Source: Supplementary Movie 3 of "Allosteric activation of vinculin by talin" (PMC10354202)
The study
The authors combine simulations, single-molecule force measurements, purified-protein assays and cell imaging to study how vinculin and talin regulate each other. They designed two vinculin mutants with charged residues changed to alanine, aimed at the contact between vinculin's head and tail: 4M (K944A, R945A, D1013A, E1015A) and 5M (the same plus E986A).

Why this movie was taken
It is part of a cell-free test of how vinculin variants act on actin with different amounts of a talin fragment, VBS1 (residues 482-636). Three panels, left to right: wild-type (WT), 4M (V4M) and 5M (V5M) human full-length vinculin, each at 350 nM with 1 µM VBS1 and 0.6 µM rabbit muscle actin. Only actin is labelled (20% Alexa-647, shown cyan); vinculin and VBS1 are not visible. TIRF microscopy shows fluorescence near the coverslip. Imaging began about 2 min after injection. The clock runs 00:00 to 14:55, apparently min:s (about 5 s per frame; the methods state 15 s). Scale bar length is not stated for the movie.

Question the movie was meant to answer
With 1 µM VBS1 present, how do actin filaments assemble and become arranged over time with each vinculin variant, and do the three differ?

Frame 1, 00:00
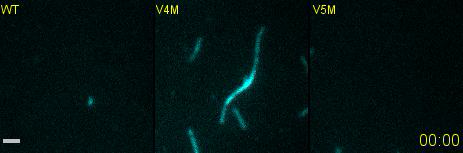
Vinculin links talin to actin at cell adhesions, and its own fold regulates that link. From other work, the head holds the tail and masks its actin-binding surface; a talin vinculin-binding site inserts into the head and releases the tail, which can then bind filaments and, by pairing with another tail, crosslink them into bundles. Here 1 µM VBS1 supplies that trigger. The 4M and 5M mutations remove charged contacts expected to hold head to tail, so these variants should open more readily, and actin reports the consequence. Actin monomers themselves nucleate slowly, then elongate mainly from barbed ends.

About two minutes after injection, assembly is at an early stage. The V4M reaction already has several separate filaments and one long, curved structure whose middle is much brighter than its ends, as expected if filaments overlap side by side there; this is probably an early bundle, though a chance overlap is possible. Wild-type actin shows only a compact spot, perhaps a short filament or aggregate, and V5M actin only faint pieces at the field edges. V4M's lead could reflect faster nucleation or better filament capture at the surface, but small fields and differing start delays could also produce it, so one frame cannot rank the variants.

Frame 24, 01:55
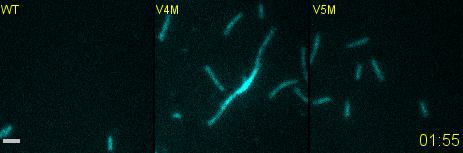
Actin is now polymerising in all three reactions, but only V4M holds a lasting filament association. Its bright middle stays at almost the same place throughout while the dimmer ends swing and bend around it, so the overlap is persistent and probably anchored to the surface. That makes a chance crossing less likely and favours a small bundle, probably held by tail–tail crosslinks between opened V4M molecules, with single filaments emerging at each end. The bundle has not clearly grown. A short filament lay almost parallel to one of its arms for a while, then separated, so proximity alone does not ensure capture.

V5M has gone from faint pieces to about seven short, similarly dim filaments, a sign of new nucleation and elongation, or arrival from solution, without stable bundling yet. The wild-type spot lengthened into a mobile rod, so it was probably a young filament rather than an aggregate; a second has entered at the edge. Sparse filaments meet rarely, so the lack of bundles in WT and V5M does not yet show weaker crosslinking.

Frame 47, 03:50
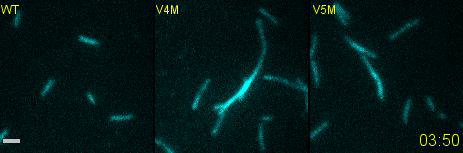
V5M vinculin now makes its first bundle. Two free filaments touch in a Y at 02:10 and by 02:15 lie side by side as one brighter rod, which then stays nearly in place. The step takes about one frame, so it must be alignment after contact, as crosslinks zipper the pair together; talin-activated wild-type vinculin zippers filaments much faster than they polymerise in other work (PMC7682986). Further filaments meet the rod's upper end from about 02:55, and by 03:50 they form a forked, overlapping contact there, which is still changing.

V4M's bundle is also growing by recruiting filaments. Mobile filaments touch its core and lower arm, and by 03:50 that arm is brighter and ends in a fork, as expected if a newcomer lies alongside it for part of its length. Capture remains selective or reversible: a separate filament still lies beside the bundle without joining.

Wild-type filaments have risen from two to about five or six and lengthened, so polymerisation proceeds, but they stay single and mobile. The mutants now look readier to crosslink, yet WT filaments are still somewhat shorter and meet less often, which could also explain the gap.

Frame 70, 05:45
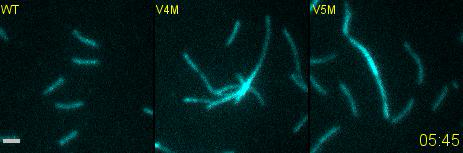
Both mutants now build multi-filament structures, and they do so faster by capture than by polymerisation. V5M's forked contact closes into one smooth bundle between 04:15 and 04:20, again in about one frame, as if crosslinks zipper the filaments together. Another filament joins its upper end by 04:35 and stays. A short filament meets the lower tip at about 05:25, and by 05:30 the bundle reaches further, so that its visible length has nearly doubled. At 05:45 its tip touches one more neighbour. These jumps fit joining through short overlaps, probably via paired vinculin tails, although actin also elongates.

V4M's core persists and gains arms. Short filaments attach to it from about 04:35 and swing around the contact, and a free filament links to one of them by 05:05, remaining attached at a hinge-like bend. A short overlap therefore seems to hold while still letting filaments pivot.

Wild-type filaments lengthen slightly, but two whose ends overlap around 05:25–05:30 do not stay joined. Free WT filaments are by now only about a tenth shorter than free V5M ones, so length and rare encounters look less sufficient to explain the difference.

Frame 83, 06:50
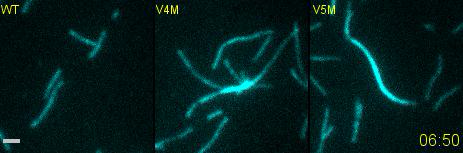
V5M's bundle thickens in one step by capturing a filament that formed elsewhere. At 06:00 a separate, fairly bright filament stands beside its lower half; at 06:05 it lies along the bundle, whose middle becomes about half as bright again. The lower ends stay splayed as several strands until about 06:20, then close by 06:25 apart from a thin spur, which is gone by 06:50. This order, side contact first and closing afterwards, is what progressive crosslinking along an overlap should give. A thinner filament that touches the bundle from the side around 06:20 is free again soon after, so some contacts fail.

V4M's splayed lower arms likewise gather into a thicker arm. They briefly separate again at 06:40, and a filament joined to their end at 06:05 is lost by 06:15, so the weakest links seem to be short end contacts. The hinged filament now merges smoothly into the core, and the upper arm's tip repeatedly meets a neighbouring filament, probably starting a small network.

Wild-type actin shows its first lasting contact: two filaments form a T by 05:50 and hold it through 06:50 without aligning. Two others lie side by side only at the end. WT vinculin may therefore crosslink weakly, though surface sticking could also hold the T.

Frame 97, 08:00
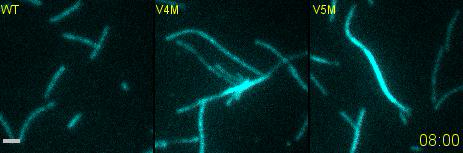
The V4M bundle is turning into a small network whose links come and go. A long free filament first becomes longer still: it meets a short one end to end at 07:15, and by 07:20 they are continuous, probably by annealing or a very short overlap. Its bent end reaches the upper arm around 07:25, leaves it, touches the filament crossing the outer arm at 07:40–07:45, and is back on the arm near the core by 07:50, lying at a shallow angle by 08:00. End contacts with few crosslinks probably release and rebind like this. At 08:00 new filaments meet the lower arm and each other nearly at right angles; whether those contacts last is not yet clear.

V5M's main bundle stays compact and straightens; its tip forks at 08:00 after a short filament drifts up to it. Nearby, two thin filaments have held a V since about 06:55, and one lengthens abruptly at 07:55, probably by joining another filament.

Wild-type's side-by-side pair overlaps at 06:55, separates by 07:00, lines up end to end at 07:15–07:20, then parts again; a three-filament contact at 07:50 is gone by 08:00. Encounters therefore happen but seldom hold, which favours weaker crosslinking. The T persists without aligning, so surface sticking remains possible.

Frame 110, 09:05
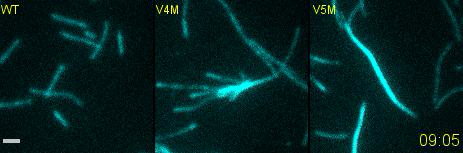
V4M's free filaments keep exchanging contacts around a core that holds. The long filament's end sits on the core at 08:25, is clear of the arm at 08:30, meets the arm steeply at 08:45, then overlaps the filament crossing that arm by 09:05, probably the start of a side branch. Such repeated release and return suggests that an end contact has too few crosslinks to last. V4M's free arms partly close at 08:55 and fan out again by 09:05, so zippering remains reversible where overlap is short. The right-angle contacts seen at 08:00 do not last.

V5M's main bundle closes its forked tip by 08:05 and stays compact, while strands gather at its upper end. Below it, repeated contacts give way to one brighter rod from about 08:35, probably a second small bundle.

Wild-type filaments make a second durable contact: a filament joins a nearly stationary one around 08:20 and pivots into a crossed junction that holds through 09:05. Pivoting suggests real filament linkage, but without alignment into bundles; others touch the T and leave.

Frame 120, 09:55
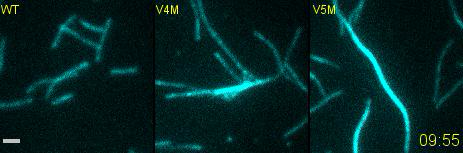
Crosslinked actin in V5M is showing capture followed by zippering. By 09:40 a filament has joined the main bundle near its lower tip, with one end splayed as a short spur and the rest running on past the tip. The spur closes by 09:50, leaving a longer, smooth bundle whose lower part is brighter than before while its middle is not. Such a local, sudden extension fits filament capture better than polymerisation, probably with paired vinculin tails engaging progressively along the overlap.

V4M's core also holds while its lower arms fan out, then gather into two by 09:55. The side branch I suggested does not consolidate: its two filaments repeatedly part and realign, and the long one's contact shifts down the arm to the core, by sliding or by release and rebinding.

In wild type, the two filaments of the crossed junction pivot into a narrow fork that partly overlaps by 09:50–09:55, the first sign of alignment there. The T keeps its open angle, but a further filament crosses the far end of its bar by 09:50. WT vinculin therefore probably crosslinks too, but more weakly or slowly.

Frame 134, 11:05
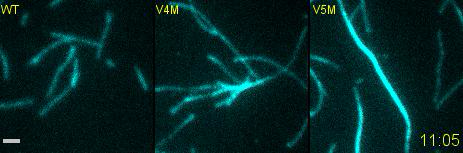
Wild-type vinculin is now linking several actin filaments, but the links behave as hinges rather than zippers. The overlap in the crossed junction does not consolidate. From 10:20 one of its filaments swings up toward the T's bar while a short, bright filament lies along the other. The two stay crossed near their lower ends until about 10:50, part there by 10:55, and by 11:05 touch at their upper ends as a loose loop, so one contact has replaced another. The T keeps its junction, and the filament at the far end of its bar remains too. The result is a changing mesh, probably held by too few crosslinks to pay the cost of bending filaments into register.

V4M filaments stay joined at the core, while their free arms alternate between gathered (10:30, 10:55) and splayed (10:20, 11:05). The long filament now keeps its foot near the core throughout, and a filament on the upper arm curls back across it by 10:55, which could add a second link.

V5M's main bundle barely changes, consistent with many crosslinks sharing the load. The smaller bundle straightens, and a thin strand extends beyond its upper end, from elongation, sliding or capture.

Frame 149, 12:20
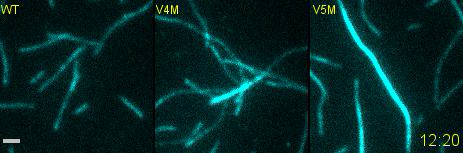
V4M's actin is becoming more interconnected around a core that is already dense and does not become denser. Its outer arms gather by 11:30, fan out at 11:55, then leave a thick, blunt-ended core by 12:20 with only thin filaments trailing from it. Such blunt ends suggest that several short filaments are held in register where overlap is long, while single filaments beyond it stay flexible. One lower arm reaches neighbouring filaments around 11:55–12:10. From 12:00 the long captured filament runs partly along the filament crossing the upper arm, and by 12:20 they enclose small gaps beside the core. This is probably a mesh, though these newest contacts are untested.

Wild-type's loose loop opens at its lower end by 11:10, yet its filaments stay hinged at the apex. The T also holds: its short filament gains an end-linked partner by 11:40, which seems lost at 12:10 and back at 12:20, while another filament stays attached at the far end of its bar. Sparse, reversible links still fit.

V5M's main bundle is stable, although a thin filament touches its upper part at 11:40 and 12:10 without staying; its capture is selective too.

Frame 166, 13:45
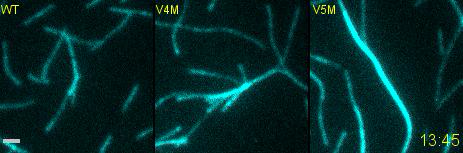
V4M's network is losing its short contacts, and its core is loosening, though the strands remain joined at one end. The mesh I suggested was mostly temporary: the long captured filament stays in contact near a short spur on the core until about 13:20, then comes away by 13:30, opening the gaps. A lower arm keeps its connection to neighbouring filaments from about 12:35 onward, and two filaments meet the upper arm in a new junction at 13:45. The blunt lower core frays from 12:50 and its dense part shrinks, partly perhaps through dye bleaching, yet its strands still converge at the upper end, where overlap is probably greatest and crosslinks share the load.

Wild-type's loop opens and closes, then its two filaments overlap along a brighter stretch by 13:45. A short filament also forms a T with a neighbouring arm. WT can evidently align filaments, but earlier reversals make permanence doubtful.

V5M's main bundle remains intact. A thin filament touches its upper part at 12:55–13:00, separates, then returns by 13:25 and stays through 13:45, without clear zippering.

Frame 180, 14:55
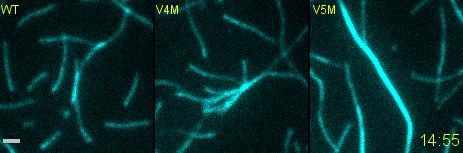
Wild-type filaments are exchanging partners rather than settling into a bundle. The overlap seen at 13:45 loosens into separate strands by 14:30. One filament then moves its upper contact along the T's bar, from the point it shared with a neighbouring arm to the T's junction, where by 14:40 it overlaps the curved filament leaving it. At 14:55 they form a chain with two brighter overlaps. Sparse crosslinks probably let go under bending and rebind nearby, so WT can align filaments, but only locally.

V4M's strands gather at 14:20 and splay again by 14:55, yet stay joined at the upper end of the core. The new junction on the upper arm opens by 13:55, and its filaments then cross beside the arm.

V5M's main bundle is unchanged, and the thin filament keeps its side contact without zippering.

The variants thus end differently: mobile, hinged WT filaments, a frayed but anchored V4M bundle, and a compact V5M bundle. This fits easier opening of the mutants by VBS1, although vinculin is unseen and each variant has only one small field.

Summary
Vinculin's head restrains its actin-binding tail. From other work, VBS1 binding to the head releases the tail, and vinculin can then crosslink filaments (PMC7682986); here only actin reports this. Actin polymerised in all three reactions. V4M already held a probable bundle at 00:00, while WT and V5M had little actin. V4M then recruited filaments, clearly by 03:50, making an anchored core with flexible arms that gathered and splayed; its dense part was largest at about 11:00 and loosened afterwards. V5M filaments first paired at 02:10–02:15, and the growing bundle closed smoothly by 04:20. It lengthened by 05:30, became about half as bright again in one step at 06:05, lengthened again by 09:55, and stayed compact. WT filaments were separate at 05:45, then formed lasting hinges from about 05:50 and 08:20. Their aligned overlaps (09:55, 13:45, 14:55) were local and changeable. Diffusion probably brings filaments together; long overlaps with many crosslinks then persist, whereas short contacts pivot or release.

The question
The movie answers partly. Actin assembles with every variant, but its arrangement differs: WT gives mobile, hinged filaments with local overlaps, V4M a frayed bundle around a persistent core, and V5M a compact bundle. Frames 06:05, 09:05, 11:05 and 14:55 show this best. In the companion movie of actin alone, filaments drift and collide without fusing into bundles. The contrast fits easier release of the mutant tails by VBS1, but the movie cannot prove it, because vinculin is unseen. Each variant has one small field, and V4M started with more visible actin, so V4M and V5M cannot be ranked. Filament length is a weaker confound than it first looks: by about 05:45 free WT filaments are only about a tenth shorter than free V5M ones.

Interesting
1. V4M makes a frayed, branching bundle and V5M a compact one (09:05–14:55), although they differ only at E986. This residue might affect tail pairing or crosslink lifetime as well as opening. Confidence is very low: in the companion 2 µM VBS1 movie V4M also makes a compact bundle, and without VBS1 V5M makes a branching network, so shape may depend on dose or field. Replicate fields, an E986A single mutant and isolated mutant tails in bundling assays would test it.

2. WT filaments pivot at lasting contacts without stable zippering (08:20–12:20). Too few crosslinks may resist filament bending. In the companion 2 µM VBS1 field WT forms brighter, aligned bundles, as expected if open vinculin is limiting. However, a lasting branch-like contact also appears with WT without VBS1, so some hinges may not need it. Labelled vinculin counted at hinges and bundles would separate these.

3. WT filaments appear later but then lengthen at rates overlapping those of free V5M filaments, so a delayed start explains their early shortness better than a strong block on growth. Barbed-end capping by vinculin's tail is known (PMC11532549), yet VBS1-activated vinculin did not slow barbed-end growth in another filament assay (PMC7682986). Confidence is moderate, since few free filaments could be followed. Matched start times and verified frame intervals would test it.

